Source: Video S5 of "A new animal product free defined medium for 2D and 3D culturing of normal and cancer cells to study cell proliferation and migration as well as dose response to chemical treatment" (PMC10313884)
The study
The authors composed a culture medium without serum, containing human proteins, and test it in growth, drug-response and cell-movement assays with several cell lines.

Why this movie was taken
It is the untreated, cancer-cell-only case in a set of spheroid movies; others use another cancer line, add cancer-associated fibroblasts, or add paclitaxel. Spheroids of human breast cancer JIMT-1 cells were placed on a flat culture-plastic surface, and the spheroid edge was set at the edge of the viewing field. Imaging is label-free phase holographic microscopy (HoloMonitor M4): colour reflects the phase shift of light through the cell, not a fluorescent marker; very thin parts may not show. The colour scale is not given; yellow is probably the largest shift. Single panel. Stated timing: every 5 min for 72 h; about half the file's frames are repeats, so the interval between distinct frames is uncertain. No clock or scale bar.

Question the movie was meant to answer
How do JIMT-1 cells at and near the spheroid edge behave over time in this medium?

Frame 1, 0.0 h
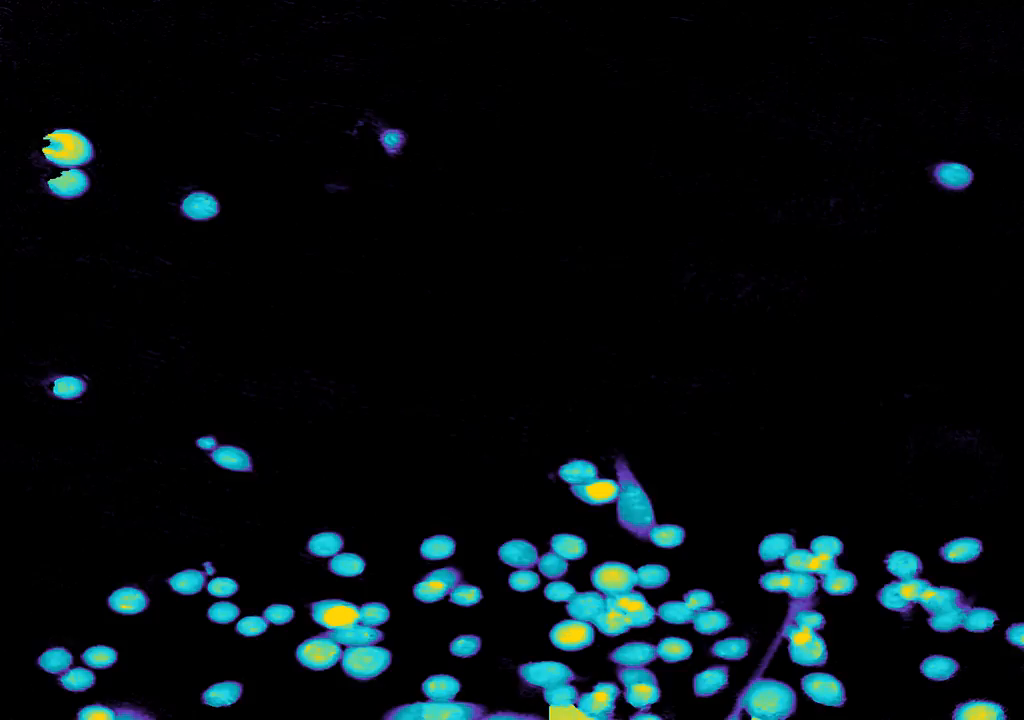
JIMT-1 cells, a HER2-amplified breast cancer line of epithelial origin, are mostly still round and barely attached here, at the start of a shift from life in a spheroid to life on plastic. In a spheroid, such cells hold together largely through cell-cell adhesion. On a flat surface, integrins can bind adsorbed proteins, and actin-driven protrusions then flatten and pull the cell forward. Serum normally supplies much of that adhesive coating and many growth factors, so the movie tests whether the defined medium's human proteins support spreading, migration and division without stroma or drug.

The spheroid itself probably lies just beyond the field, where larger masses are cut off by the border. Near it, dozens of compact cells sit singly or in small clusters, probably shed during transfer, while the plastic farther out holds only a few. Their strong phase shift fits thick, rounded bodies, greatest where cells are tallest or overlap; roundness alone cannot separate unattached cells from mitotic or dying ones. A few have already gripped the surface: one cell is spindle-shaped with a thin, tapered end, and a long, thin process runs between clusters. Adhesion is therefore possible here, but whether these cells are migrating cannot be told from one frame.

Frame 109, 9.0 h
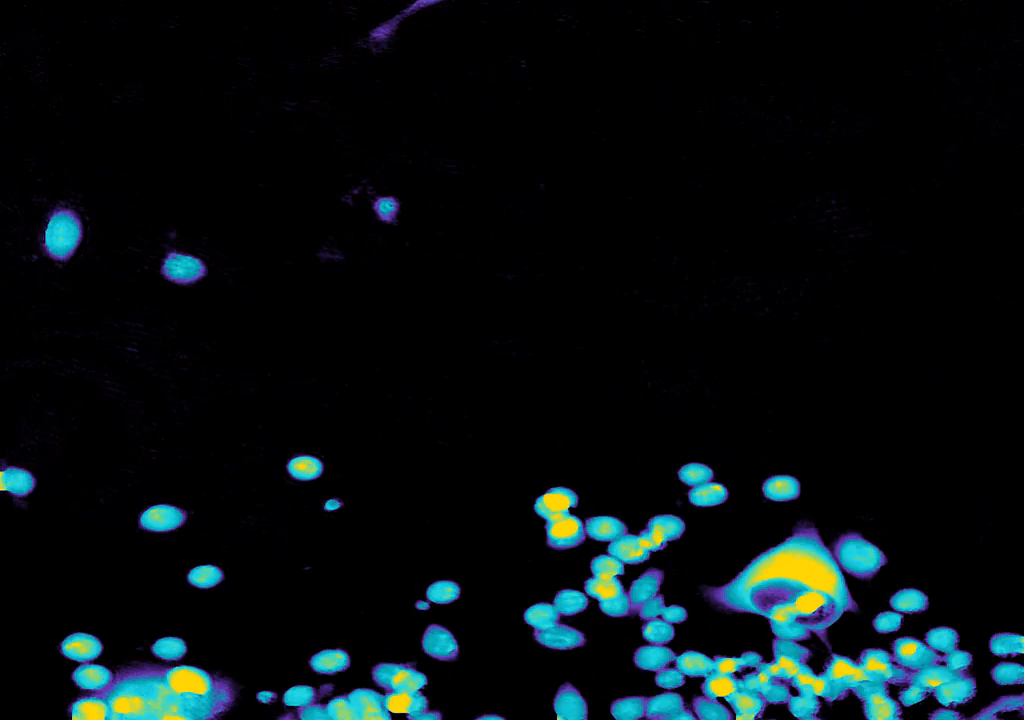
A very large cell, or tightly fused group of cells, is crawling out from the spheroid side onto the plastic. Its broad, thin leading protrusion widens into a fan by 4.5 h; the thick body follows by 6 h, then draws up into an angular shape with a trailing process. This is the usual order for actin-driven extension followed by actomyosin contraction. Its weak-phase hollow could be a vacuole or an engulfed neighbour, but phase-wrapping error in so thick a body could mimic both. The long process noted at 0 h was probably its leading extension.

Proliferation is under way: between 4.3 and 4.5 h one thick, compact cell becomes two touching cells, each about half its footprint, which then move apart. A cell can therefore divide without first being spread.

On the open plastic, the larger of a touching pair crawls to the far border by about 7 h, while its spindle-shaped companion loses contact and draws in to a compact form. Compact cells also change neighbours in differing directions, so "barely attached" was too strong; many are probably motile with small contacts. A field shift of about two cell diameters in the first 10 min mimics retreat.

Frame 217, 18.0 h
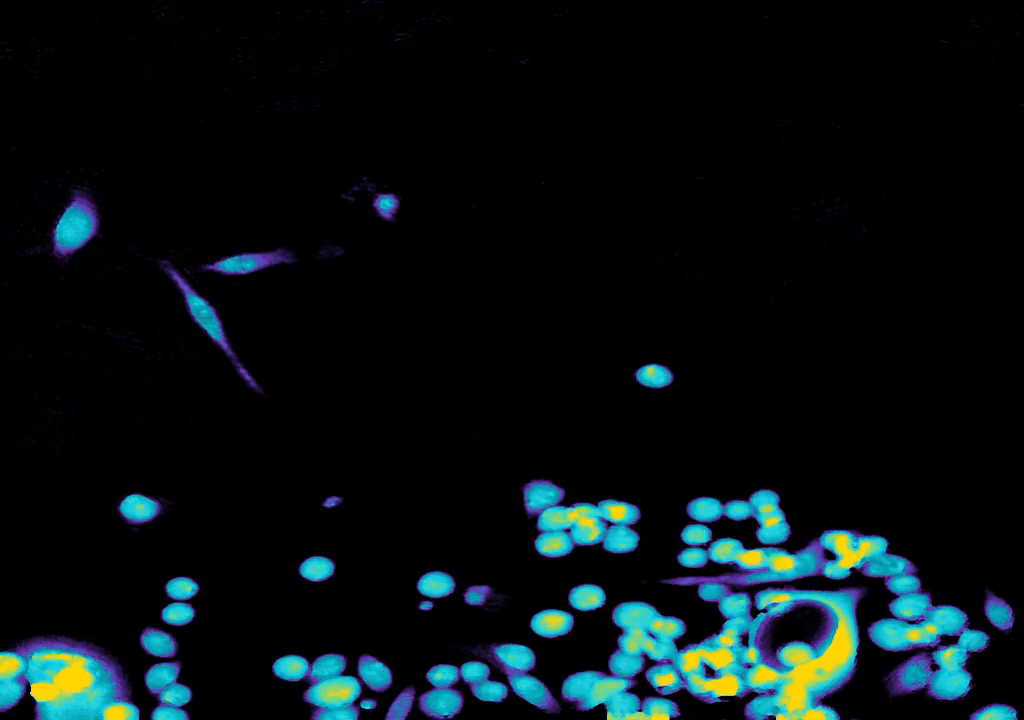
The escape from the spheroid is uneven: single cells colonise open plastic while the crowd behind mostly rearranges. One compact cell moved outward while still rounded, then between 13.5 and 15 h became a bipolar spindle, drawing out long processes by 18 h. A neighbouring resident elongated after 15 h, while a third alternates between rounded and pointed. These cells probably adhere weakly at first, then build stronger integrin contacts that hold actin-driven processes out; retraction would explain the reversals. Another compact cell led the crowd outward after 15 h, so rounding does not preclude movement.

Division adds cells outside the crowd too: an isolated, thick oval cell between the spheroid and the open plastic splits into two equal, touching daughters between 16.2 and 16.3 h. They stay as a pair to 18 h, so a close pair can be siblings rather than recruits.

Near the spheroid, cells regroup into tight clusters and chains, consistent with retained cell-cell adhesion. The giant cell has stalled. Its hollow persists and enlarges into a sharp ring containing a body, with thick cytoplasm pushed into a crescent, favouring a vacuole or cell-in-cell structure, though phase wrapping remains possible. Crowding near it could reflect immigration or division.

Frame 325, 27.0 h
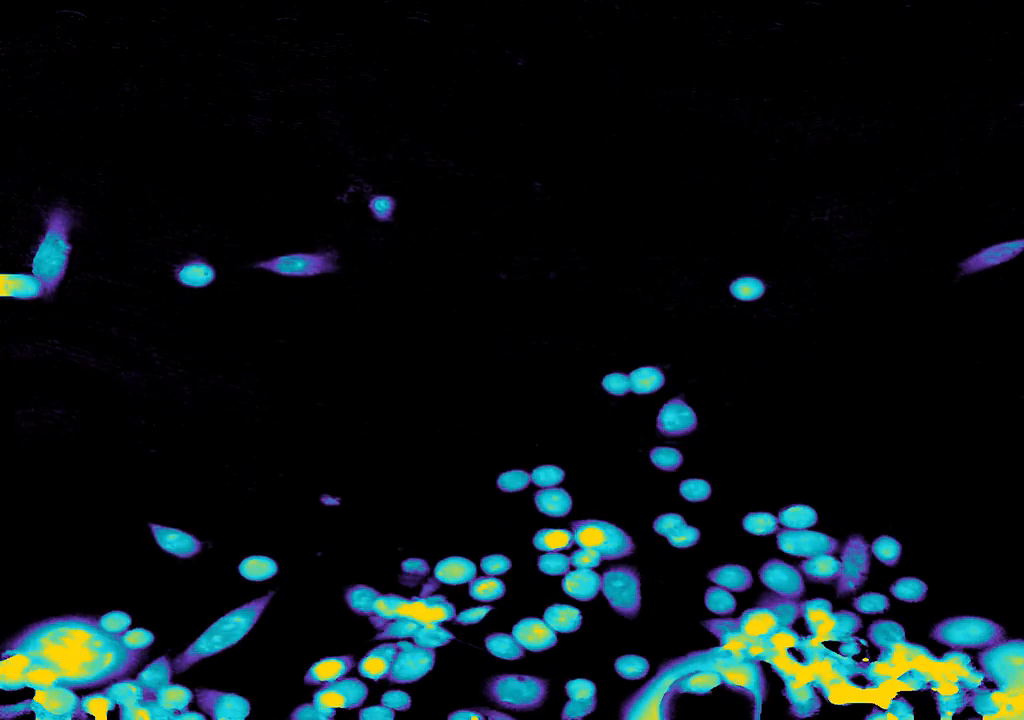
The advance onto plastic is now a stream rather than lone scouts. The rounded pioneer crossed open plastic and neared the side border by 22.5 h; the spindle there from 25.5 h may be the same cell. Behind it, compact cells left the crowd from 21 h and form a loose file by 27 h. Stationary debris argues against field shift. Such travel with little visible spreading suggests weak adhesion and contractile, amoeboid-like movement, though protrusions too thin to register could also drive it. Two equal, adjacent cells at 22.5 h are not fresh daughters: they left the crowd one after the other from about 20.5 h and met at 21.5 h. A true division ends the interval, when a single compact cell within the stream becomes furrowed into two equal halves at 27.0 h.

The giant cell is not merely stalled: it withdraws toward the spheroid and then sideways, keeping its hollow and, at 21 h, a thin tether. The long process stays behind with a cell in the crowd, so at this stage it is not the giant's. Nearby cells gather into thick, coalescing masses, probably combining cell-cell adhesion with overlap, so dispersal and reaggregation proceed together.

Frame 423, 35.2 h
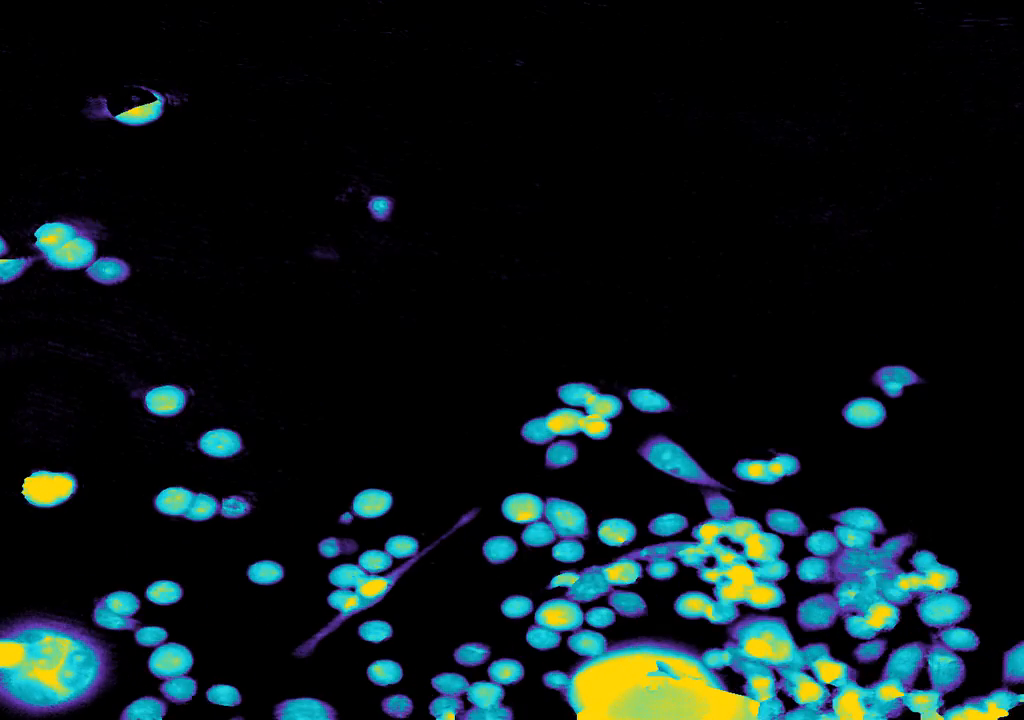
The front keeps advancing as a loose crowd: more cells populate the zone beside the spheroid, and compact cells settle onto plastic that was nearly empty. Division contributes, since the cell furrowed at 27.0 h has separated into two equal daughters by 27.2 h; immigration from beyond the field probably contributes as well, in unknown proportion. One thick coalescing mass moves outward and by 35.2 h loosens into a rosette of distinct cells, suggesting its cell-cell contacts are remodelled rather than fixed.

A rounded scout, probably one cell, crosses open plastic toward the side border by 33.8 h without visibly spreading, strengthening the case for weakly adherent movement. Elsewhere, a spindle that barely moved for hours has left its site, where a faint residue could be membrane shed from its adhesions. A bipolar cell stretches thin processes past a cluster from 33.8 h, so both modes coexist.

The giant body, now cut by the field border, switches from hollow to very strong phase. Jagged or straight edges to the strong and empty patches point to failed phase reconstruction of a thickened dome, so the switch does not by itself argue against the graded-walled hollow seen earlier.

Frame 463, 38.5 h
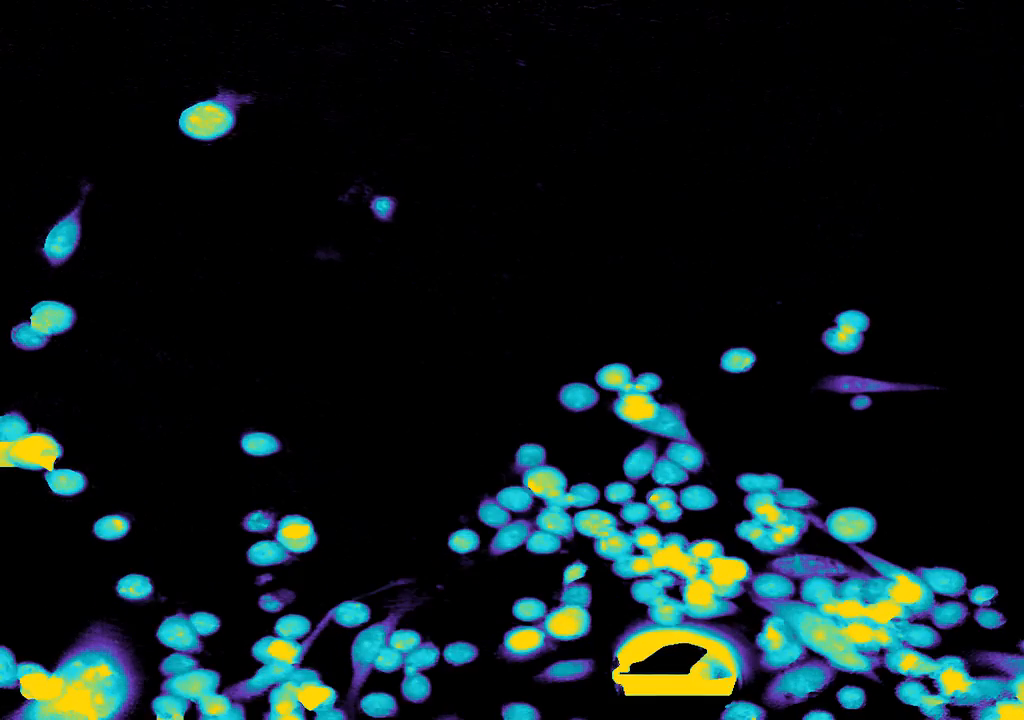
The cells keep switching between compact travel and flattened attachment, with little net advance of the central front. On the open plastic, two compact cells become long-armed spindles by 36.2 h; one stretches until about 37.4 h, but only compact cells remain there by 38.5 h. This hours-long cycle fits actin-driven extension, then contraction or weakening of integrin contacts. By contrast, a cell ahead of the crowd flattens into a thin spindle and stays put, while a rounded pair enters from the side border after 36.8 h and travels past it still together. Cell-cell adhesion probably keeps the pair coupled.

At the crowd's outer tip, a spindle repeatedly reshapes beneath compact neighbours. A nearby stacked group opens into a quartet by 36.2 h; unstacking is likelier than division, since no furrowing cell is seen there. By 38.5 h the quartet has left its site, perhaps rejoining the crowd.

The large dome beside the spheroid flips from hollow to solid and back between successive frames near 37.2 h. No cell restructures that fast, and the patches have jagged edges, so these flips are reconstruction failures in a very thick body; whether it holds a real cavity cannot be judged here.

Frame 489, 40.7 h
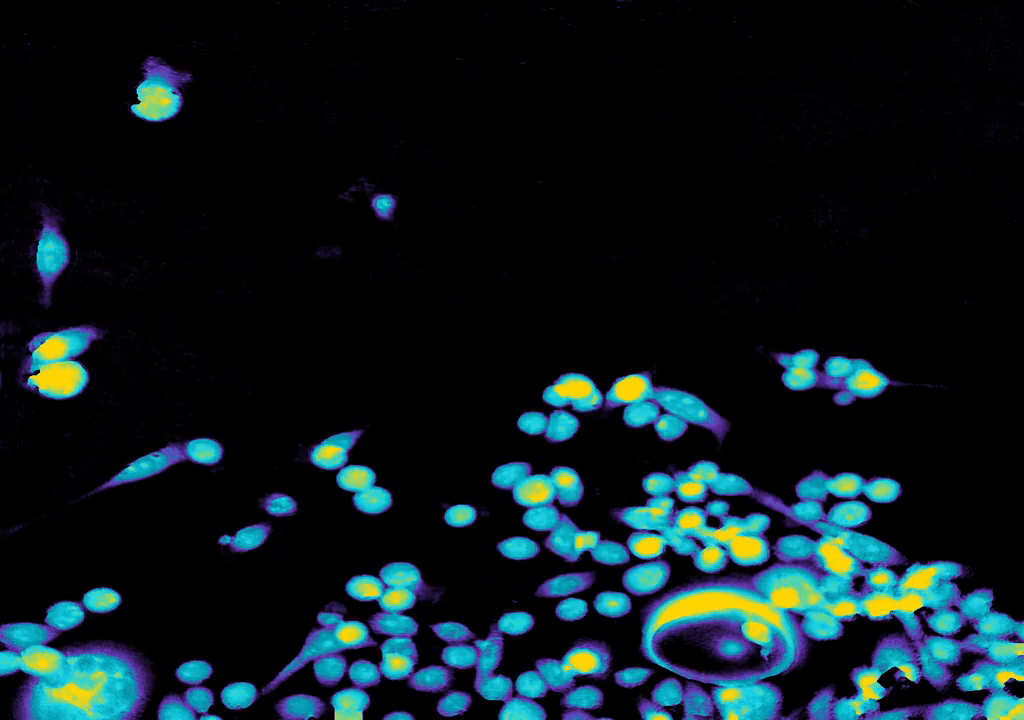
The cells now show how the compact form travels: the most distant scout steers with a thin protrusion. Its faint fringe points outward, then sideways, back toward the spheroid, sideways again and finally outward, and each time the thick body follows, carrying the cell round a loop by 40.7 h while nearby debris stays fixed. This fits an actin-driven lamella that reorients within tens of minutes, with no stable directional cue evident. It weakens my earlier amoeboid reading; other compact cells may have fringes too thin to register.

Attached spindles appear to act as gathering points. A compact pair leaves the crowd after 39.2 h and by 40.3 h joins the thin spindle ahead, where others already sit. At the crowd's tip, compact cells form an arc with another spindle, which pulls in its long tail by 40.3 h; the tip group then separates. Cell-cell adhesion probably couples them, though chance contact is possible. Near the side border, a compact cell becomes a spindle by 39.2 h and then lengthens.

The giant body's hollow steadies by 40.5 h, with a thin rim, thickness grading smoothly into it and an enclosed body. That favours a real thin or fluid-filled space over the reconstruction failures of the last few hours.

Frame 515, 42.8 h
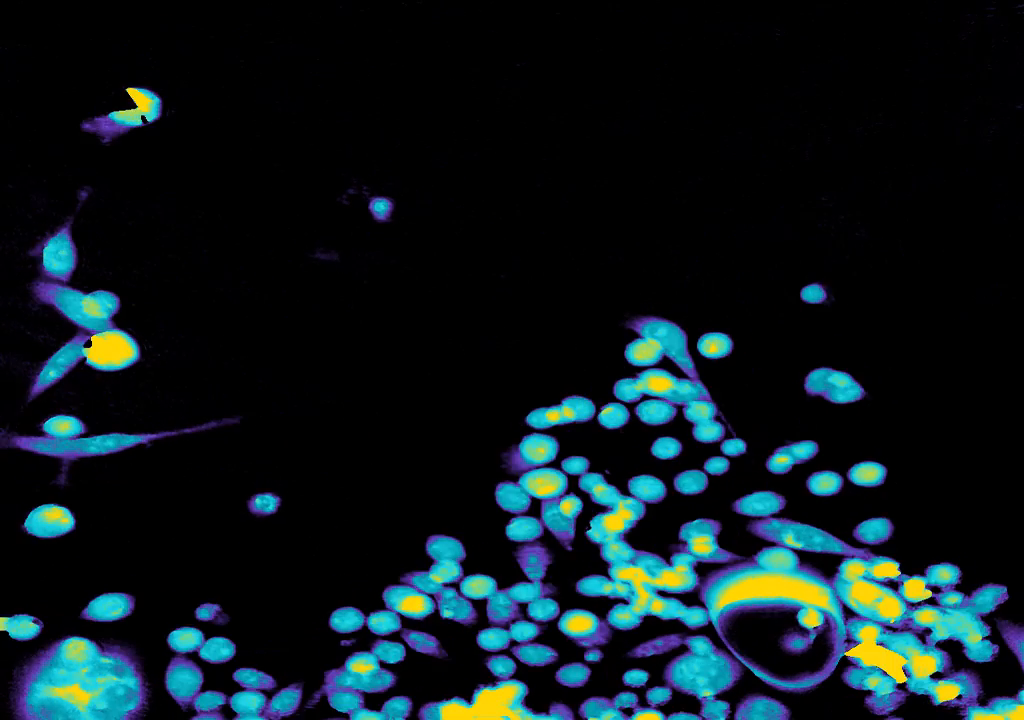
The central crowd is pushing outward again behind a polarised, well-attached cell. A spindle in its outer arc first points back toward the spheroid, then reaches the apex by 42.1 h with a broad outward front and a long trailing process. This fits actin-driven extension ahead and slow release of rear adhesions. Compact cells move up around it as the dense knots behind loosen, but these frames cannot show whether it leads them or only travels alongside.

The gathering-point idea weakens: the group around the thin spindle leaves its site, joins the arc by 41.4 h, then splits, leaving a lone cell and a close pair. Contacts are therefore short-lived. A trio left of the crowd also rejoins it, so traffic runs both ways.

The distant scout moves outward until about 42.1 h; its fringe has by then swung back, and the body follows, strengthening the steering reading. Near the side border, further spindles enter, while another spindle slides borderward with a compact companion.

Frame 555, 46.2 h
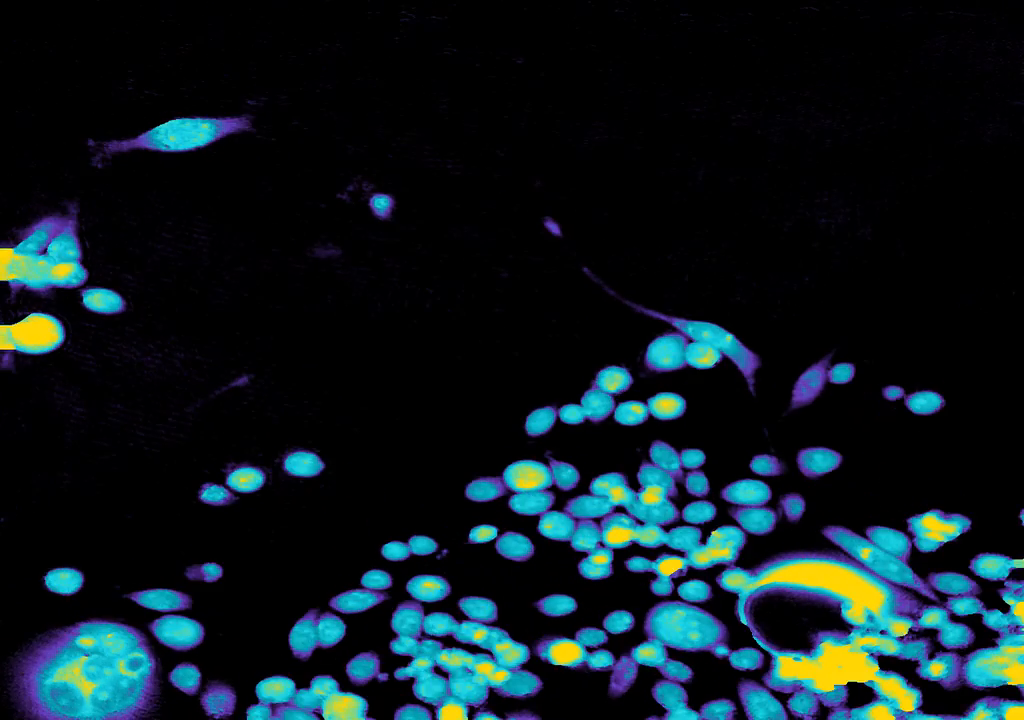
The attached cells now extend far without carrying themselves or the crowd forward. The apex spindle's broad front narrows into a long process whose tip advances steadily outward to 46.2 h, yet its body shifts mainly sideways and its rear process persists. Probably adhesions at both ends hold it in tension. Compact cells touch its flank, but the central front barely advances, weakening the idea that this cell leads.

The distant scout stops steering: after reversing direction several times, it briefly puts out opposite processes at 44.5 h, then elongates from 45.6 h into a flatter spindle with lower phase, so one cell uses both modes.

Near the side border, a spindle slides out of view while its tail tip stays behind, consistent with a firmly held rear adhesion; the link may have snapped or become too thin to register. Meanwhile compact cells move outward from the lower crowd, and a small body, still until 45.1 h, shifts with them, perhaps dragged by contact.

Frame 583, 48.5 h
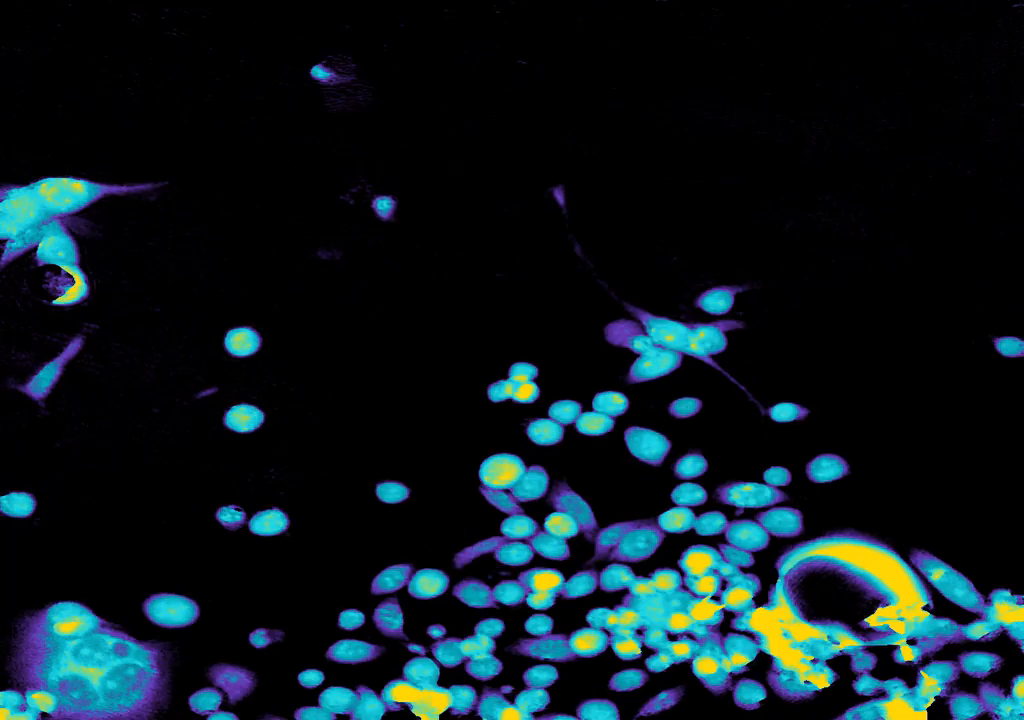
The attached form proves mobile too: the distant scout, now a spindle, glides back to the side border and joins the cells there by about 47.8 h. Its elongation was therefore not settling down, as my last note implied. Meanwhile a small dense body with a thin, rounded fringe enters there at about 47.3 h, first keeps close to the far border, then moves several cell diameters over open plastic by 48.5 h. It outpaces the spindle. The fringe could be a lamella, but also the blister of a dying, drifting cell.

At the apex, compact cells gather along the stretched spindle and one lies beyond it by 48.5 h, but the crowd behind hardly advances. The spindle's long process inches outward until 48.1 h, then slips back slightly as the group reshapes and a rear process thins to a thread, consistent with shared tension on its adhesions.

One neighbour is probably dying. Its edge is knobbly with blebs from 46.9 to 48.1 h, then at 48.3 h the blebs vanish and a pale, smooth swelling balloons out beside it. In other cells, apoptotic blebbing can pass into such ballooning when caspase-3 cleaves DFNA5, also called gasdermin E (PMC5216131); no death marker was used here.

